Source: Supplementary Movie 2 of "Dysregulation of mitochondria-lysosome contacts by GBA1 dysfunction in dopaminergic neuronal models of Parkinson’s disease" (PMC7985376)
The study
The authors grow midbrain dopaminergic neurons from human induced pluripotent stem cells (healthy controls and Parkinson's disease patients with GBA1 mutations) and use live imaging to study how mitochondria and lysosomes behave relative to each other.

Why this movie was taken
It belongs to the basic description in wild-type, untreated neurons. Mitochondria are labelled with Mito-RFP (red) and lysosomes with Lyso-GFP (green); yellow can appear where the two signals overlap. It is live confocal imaging with a 100x objective, one frame every 2 s, played back at 10x speed. There is a single panel: a small, enlarged crop of one neuron on a black background; which part of the neuron is not stated for this movie. The printed clock (min:s) runs from 00:00 to 02:34. Scale bar 500 nm. The white arrow was added by the authors to mark the site they were following; it is not part of the cell.

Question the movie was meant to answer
How do the lysosome and mitochondria at the marked site behave relative to each other over time, and what, if anything, happens to each of them?

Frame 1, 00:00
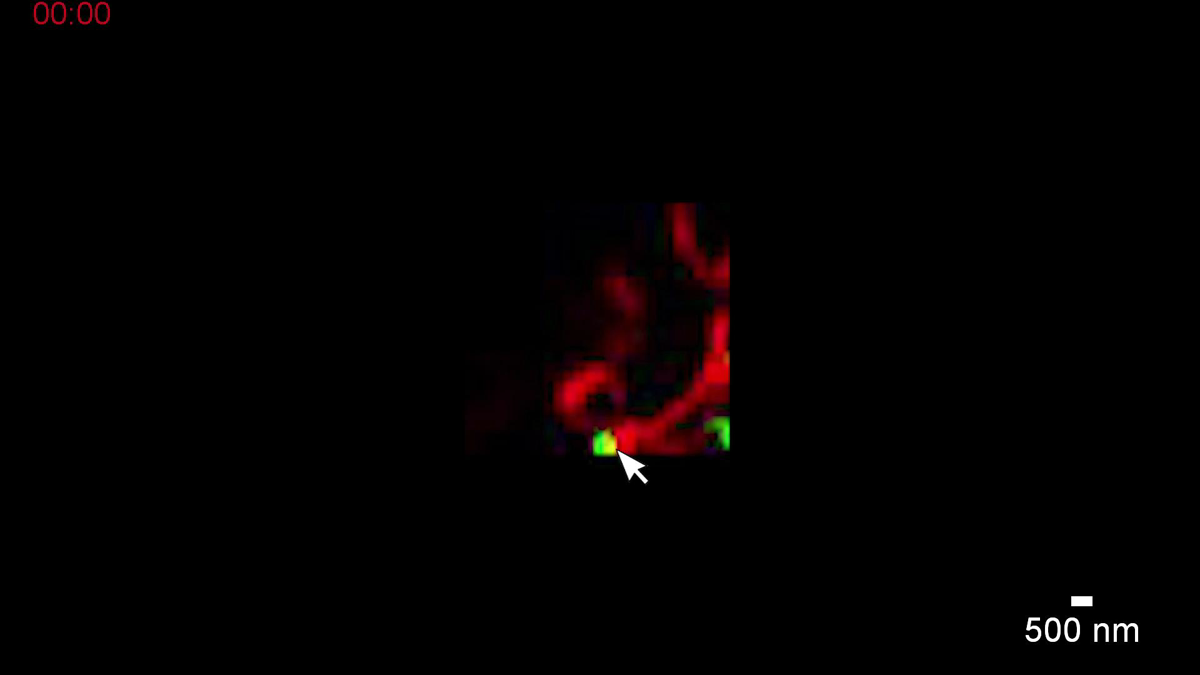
In this wild-type dopaminergic neuron, a lysosome sits against the end of a mitochondrion, so the two organelles may already be in membrane contact. Mitochondria supply ATP and buffer calcium, and they constantly move, fuse and divide; lysosomes degrade cargo and sense nutrients. In other cells the two can tether without any degradation, through lysosomal Rab7 in its GTP-bound state. The contact is released when Fis1 recruits the Rab7 GAP TBC1D15 to mitochondria, and such contacts can mark sites of mitochondrial fission. The movie tests whether this pair stays together, separates, or changes either partner.

At the arrow, the Lyso-GFP-labelled lysosome, about half a micrometre across, abuts the tip of a Mito-RFP-labelled tubule, and the signals overlap only on the side facing it. That one-sided overlap fits apposition better than a mitochondrial fragment enclosed in a lysosome. Still, confocal resolution cannot separate a true tether, with a gap of roughly 10 nm, from close neighbours, and one frame says nothing about duration. Just beside the lysosome, a second mitochondrion is curled into an open ring; whether it joins the tubule is unclear. The other mitochondria are elongated, with no sign of widespread fragmentation, and another lysosome lies near them at the crop's edge.

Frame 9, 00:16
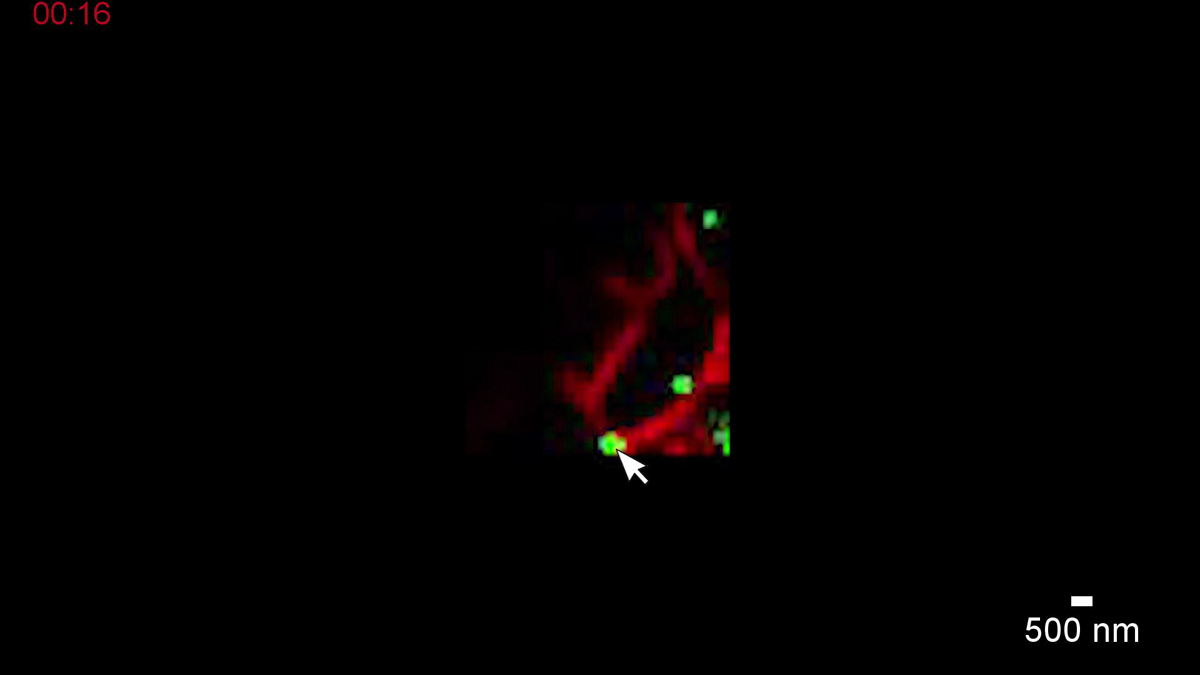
The lysosome holds its place at the tubule tip for the whole 16 s while the organelles around it rearrange, which favours a tether over a chance encounter, although two slow-moving neighbours could still look like this. The lysosome keeps roughly its size and the tubule tip persists, so there is no sign of engulfment.

The neighbouring mitochondrion uncurls: its ring opens into a hook by about 8–10 s, then straightens, so the ring now looks like the looped end of a longer mitochondrion. Its near end meets the tubule tip at the lysosome, joined by weak Mito-RFP signal that dips at 12–14 s and returns. The lysosome may therefore sit where two mitochondria meet, or at the bend of a single one, which is where a fission-marking lysosome would be expected; no lasting break is visible yet. The far end branches, with one arm reaching a third tubule. Motor pulling along microtubules probably drives this, but fusion cannot be told from overlap, and part of the mitochondrion may have come into focus.

Other lysosomes are mobile: one apparently shifts about 0.8 µm along the tubule, so the marked lysosome's stillness looks local, not a general arrest of transport.

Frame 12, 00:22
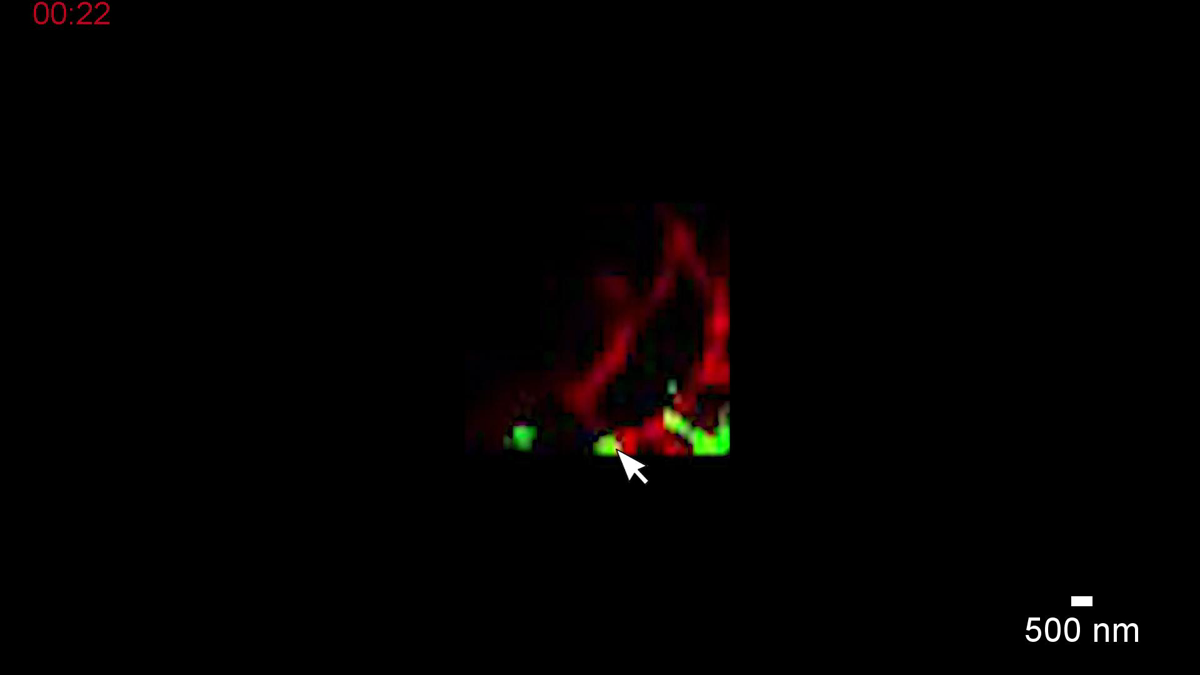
The marked lysosome keeps its hold on the tubule tip through 22 s while lysosome traffic picks up around it, strengthening the case for a stable contact. Its overlap with Mito-RFP looks broader at 22 s, but this could be a slight tilt or focus change, not uptake of mitochondrial material.

The neighbouring mitochondrion, still reaching the tubule tip at 18–20 s, now stops short of it, leaving a dark gap beside the lysosome. Two touching mitochondria drawing apart, or one mitochondrion dividing at the lysosome, would both look like this; the link dimmed once before and recovered, so fission is only a possibility. Its link to the third tubule breaks and reappears within seconds, which favours overlap or focus over fusion there.

Another lysosome appears beside the neighbouring mitochondrion at 20 s and, if it is the same one, lies about 1.3 µm away 2 s later, about 0.65 µm/s, in the range of microtubule motors. Lysosomes also gather at the tubule's other end, where by 22 s an elongated Lyso-GFP arm overlies it: a tubular lysosome, several in a row, or one moving during the scan. The tubule looks patchier there, but one frame cannot show fission.

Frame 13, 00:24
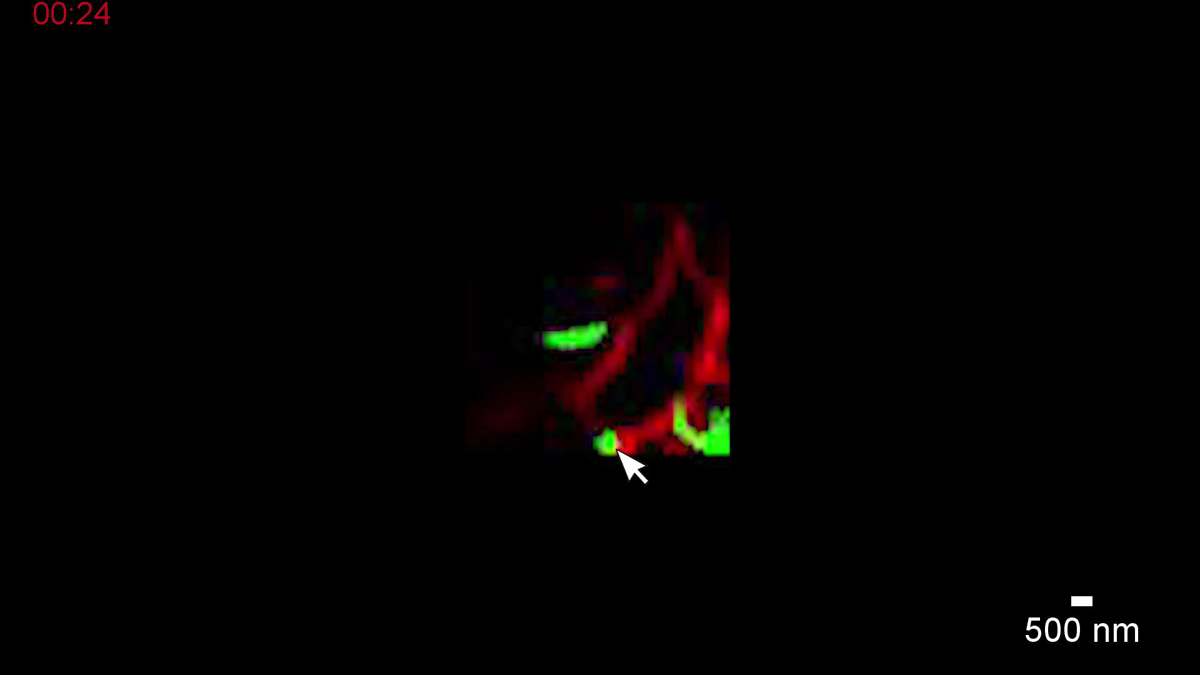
The marked lysosome stays docked at the tubule tip through 24 s while other lysosomes keep moving, so the contact is still neither released nor resolved. The broad overlap with Mito-RFP seen at 22 s shrinks back toward the side facing the mitochondrion, which argues against uptake of mitochondrial material. The tubule again looks continuous toward its other end, so its patchiness at 22 s was probably not fission.

The solitary lysosome has left its position, and a bright, elongated Lyso-GFP body about 1.5 µm long now lies beside the neighbouring mitochondrion. If this is the same lysosome, it covered nearly 3 µm in 2 s, fast but feasible for microtubule motors; its length could be stretching or motion during the scan. A different lysosome entering focus is equally possible.

At the tubule's other end, the Lyso-GFP arm persists but bends more upright, favouring a flexible tubular lysosome or a linked row over a single-frame motion streak.

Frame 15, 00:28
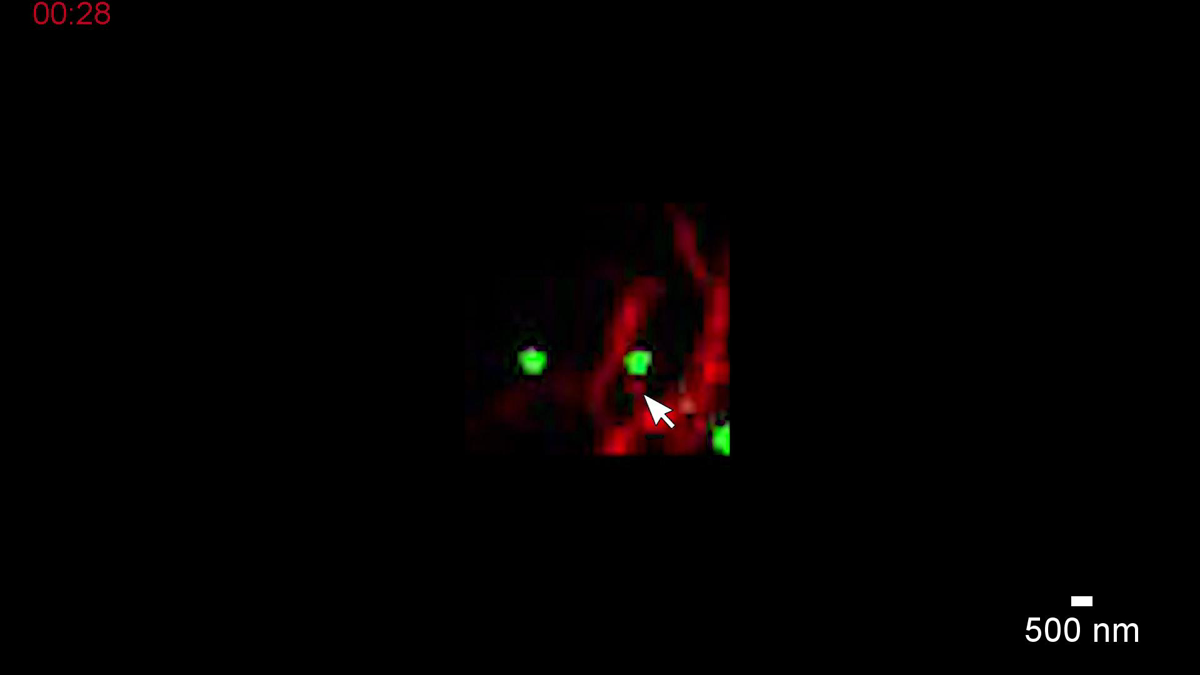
The marked lysosome ends its stationary phase and starts moving, probably pulled by microtubule motors. It leaves the tubule tip by 26 s and is about 2 µm away by 28 s (roughly 0.5 µm/s), round and unchanged in size, so the pause at the tip was not a permanent arrest. If it is the same lysosome, which the emptied site supports, the contact may not have simply let go. At 26 s it still abuts Mito-RFP signal, and at 28 s a faint Mito-RFP spot and thread lie between it and the tubule. The lysosome could be drawing out a thin mitochondrial extension through a persisting tether; unrelated mitochondrial movement or focus change is equally possible, and neither fission nor uptake is shown.

The lysosome now also sits beside the neighbouring mitochondrion, whose link to the third tubule has again disappeared. The elongated Lyso-GFP body is gone at 26 s and a round lysosome lies nearby at 28 s, making a motion streak more likely. The arm at the tubule's other end largely disappears by 28 s.

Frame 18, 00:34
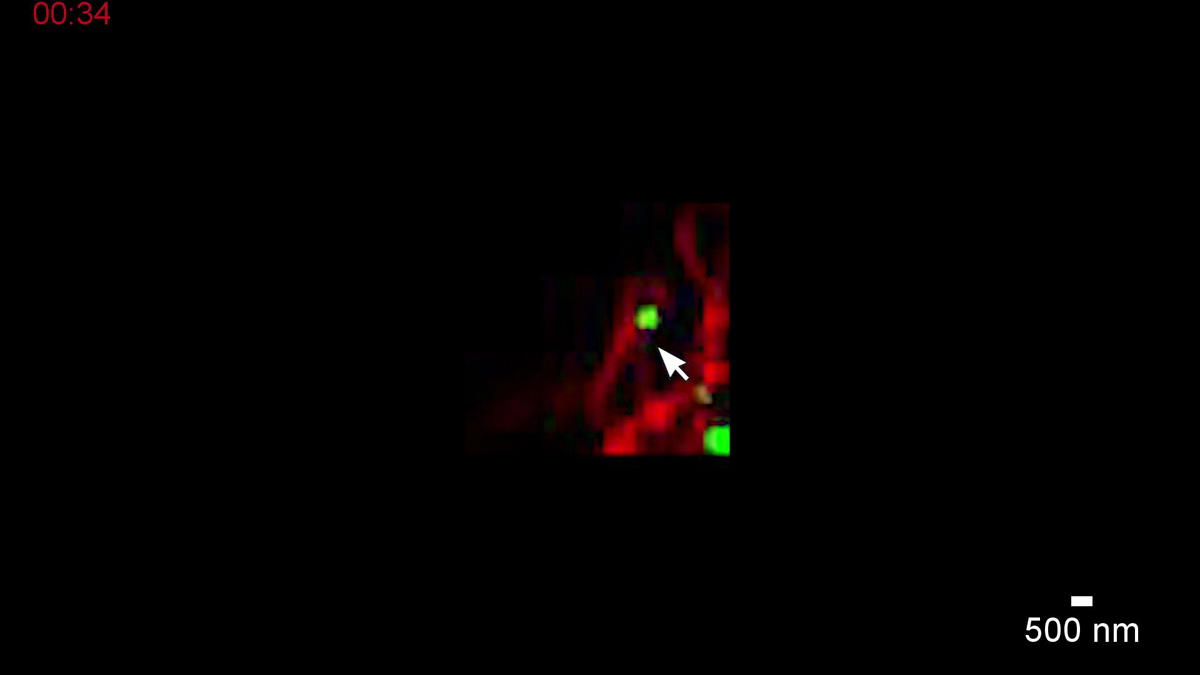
The marked lysosome keeps moving away from the tubule, now along the flank of the neighbouring mitochondrion, and it slows. It covers about 0.6 µm by 30 s, then only 0.2–0.3 µm per 2 s, ending roughly 1 µm further on beside that mitochondrion's far end. Motors still probably drive it, with the slowing perhaps reflecting drag, a pause or a new contact. The mitochondrial end appears to hook around it by 32–34 s, but passing close by would look the same.

A faint Mito-RFP thread trails from the lysosome back to the tubule at 30 s, supporting the idea of a drawn-out mitochondrial extension. It then fades almost completely by 34 s. Thinning, retraction, breakage or loss of focus could each explain this, so fission is not shown. The lysosome stays round, with no sign of uptake.

The solitary lysosome barely moves until 32 s and is gone at 34 s, so it either left quickly or dropped out of focus.

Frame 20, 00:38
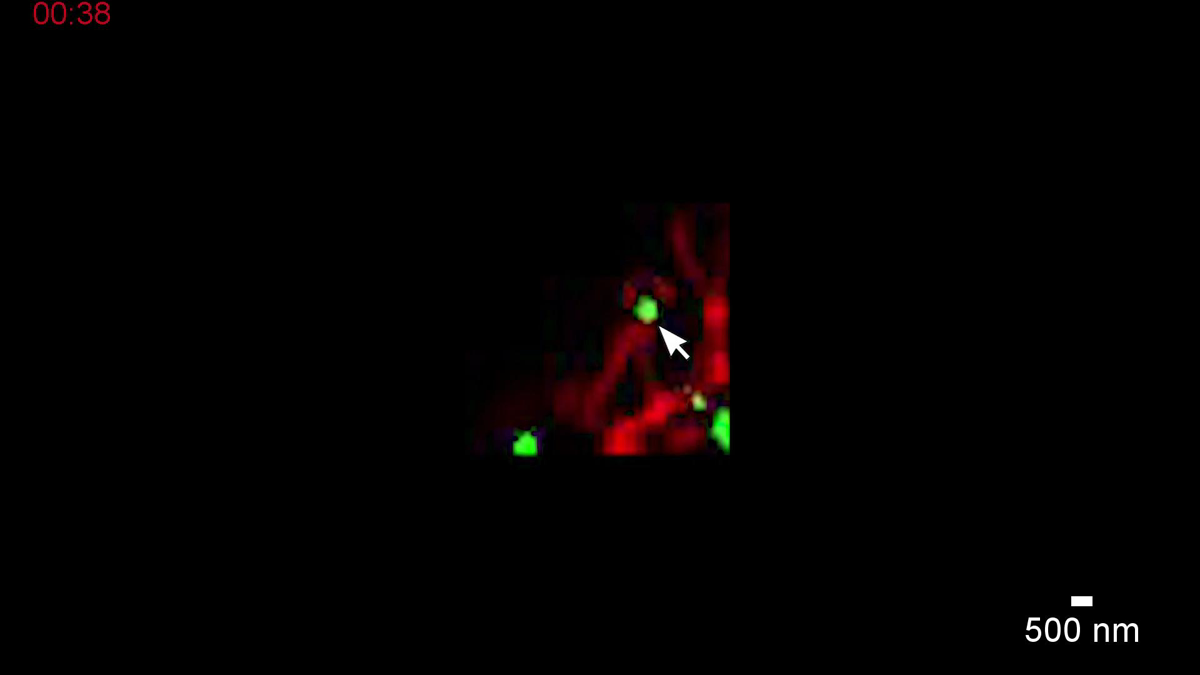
The marked lysosome has almost stopped, creeping only about 0.2 µm in 4 s after its earlier run, and it has settled at the far end of the neighbouring mitochondrion. Motor pulling may be balanced here by drag or a new tether, though a simple pause would look the same. By 38 s the mitochondrion's shaft runs up to the lysosome, while weaker Mito-RFP patches flank its opposite side. The mitochondrial end therefore probably curves around the lysosome, and the gaps could reflect thinning, focus or the start of separation; fission is not established. The lysosome stays round and similar in size, with no clear sign that it has taken up mitochondrial material.

A faint Mito-RFP strand again runs from near the lysosome toward the original tubule at 36–38 s, making permanent breakage of the earlier thread less likely, if it is the same strand.

Another lysosome appears at the crop's edge at 38 s, so lysosome movement continues nearby.

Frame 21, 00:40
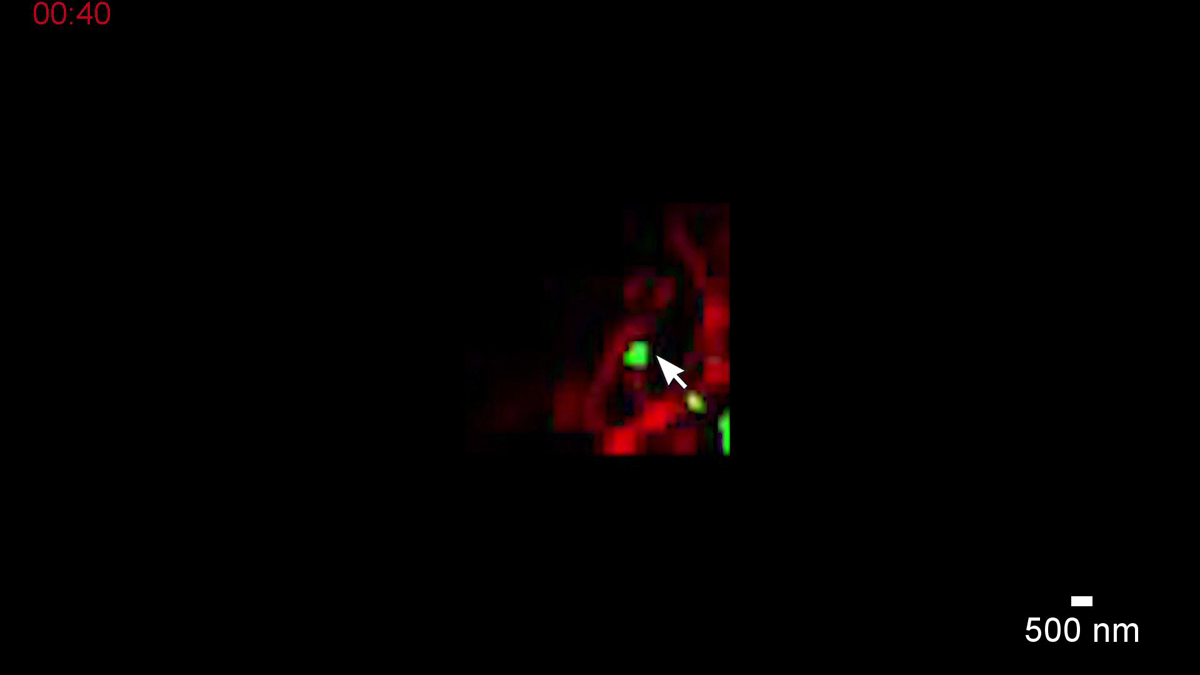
The marked lysosome reverses, running about 1.1 µm back toward the original tubule in 2 s (about 0.5 µm/s, similar to its outward run). A switch between opposing microtubule motors (kinesin and dynein) would explain this. Recoil of a stretched mitochondrial tether is also possible: a faint Mito-RFP spot lies between lysosome and tubule at 40 s, but no continuous thread is resolved.

The weak Mito-RFP patches stay at the neighbouring mitochondrion's far end as the lysosome leaves, so they were not firmly attached to it, and any contact there was brief. A dim gap between patches and shaft remains, but the end may simply curve out of focus, so fission is still unproven. The lysosome now lies along the shaft's flank, similar in size and without obvious captured mitochondrial material.

The lysosome at the crop's edge disappears, while a small Lyso-GFP spot overlapping Mito-RFP persists at the tubule's other end, so only some lysosomes are moving.

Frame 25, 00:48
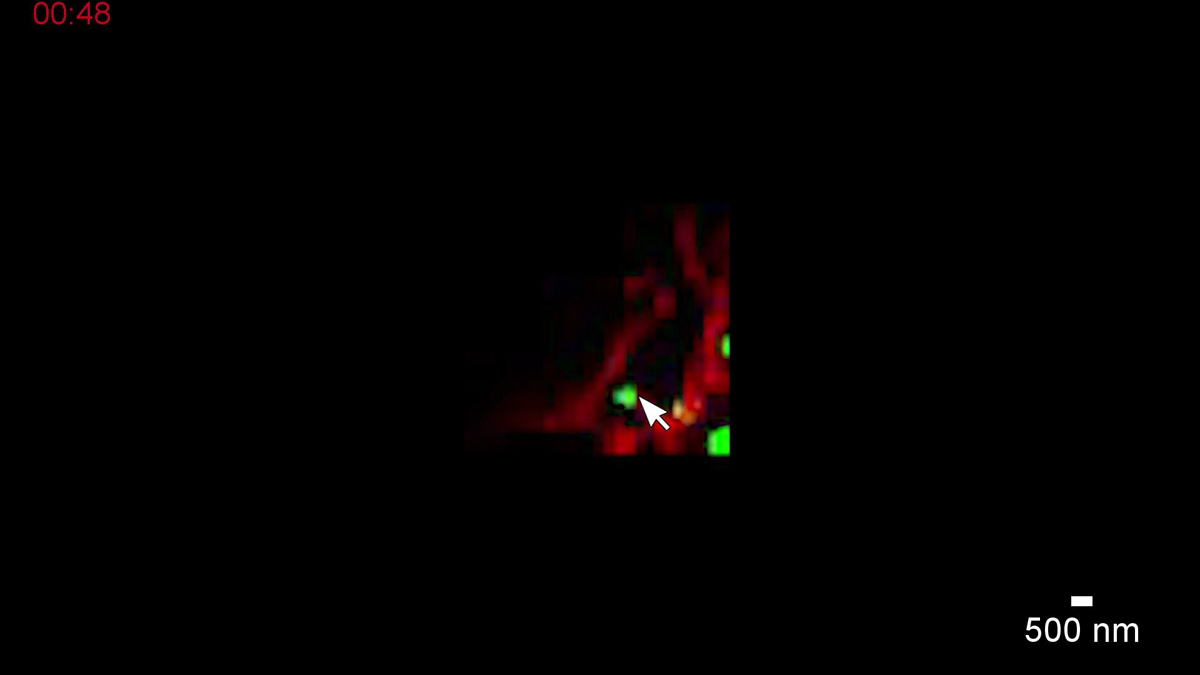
The marked lysosome keeps returning toward the original tubule, but far more slowly: about 1 µm in 8 s, in uneven steps of roughly 0.1–0.4 µm per 2 s. Elastic recoil should only decay, yet the lysosome nearly pauses at 44–46 s and then speeds up again. That, and the absence of a clear Mito-RFP thread to the tubule, favours motors working against drag or brief contacts with the neighbouring shaft it skirts. By 48 s it remains next to this shaft, short of the tubule and not clearly redocked.

The neighbouring shaft again reaches the patches at its far end at 42–44 s, so the earlier gap was probably focus or thinning, not fission. The tubule looks interrupted at 44 s, more continuous at 46 s and patchy again at 48 s, so division is unproven there too.

At the tubule's other end, the small overlapping spot shifts about half a micrometre and looks more Mito-RFP-rich by 48 s; contact, overlap or uptake are indistinguishable. More lysosomes enter nearby.

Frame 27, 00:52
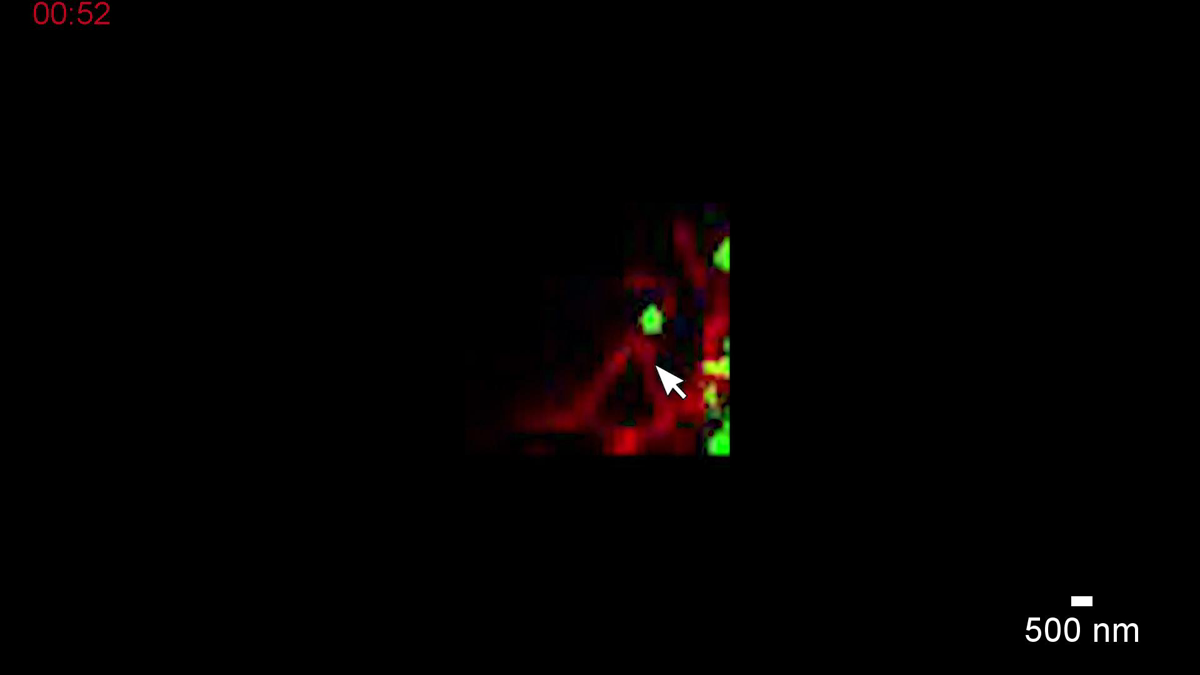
The marked lysosome reverses again, holding still through 50 s and then running about 1.9 µm outward by 52 s, back toward the neighbouring mitochondrion's far end. At roughly 1 µm/s, this is its fastest run so far and strongly favours motor transport over recoil: a burst after a pause fits a shift back to the opposing microtubule motor, if the vacated site means it is the same lysosome.

A Mito-RFP strand about 2 µm long appears with this run, reaching from beside the original tubule up to the neighbouring shaft just behind the lysosome. The lysosome may have pulled out a mitochondrial extension through a contact, which revives the tether idea. However, the strand does not clearly touch the lysosome, and an existing tubule swinging or coming into focus would look the same; a joined tip does not prove fusion.

The small overlapping spot leaves its place by 50 s. By 52 s several lysosomes crowd the crop's edge, some overlapping Mito-RFP, without evidence of uptake.

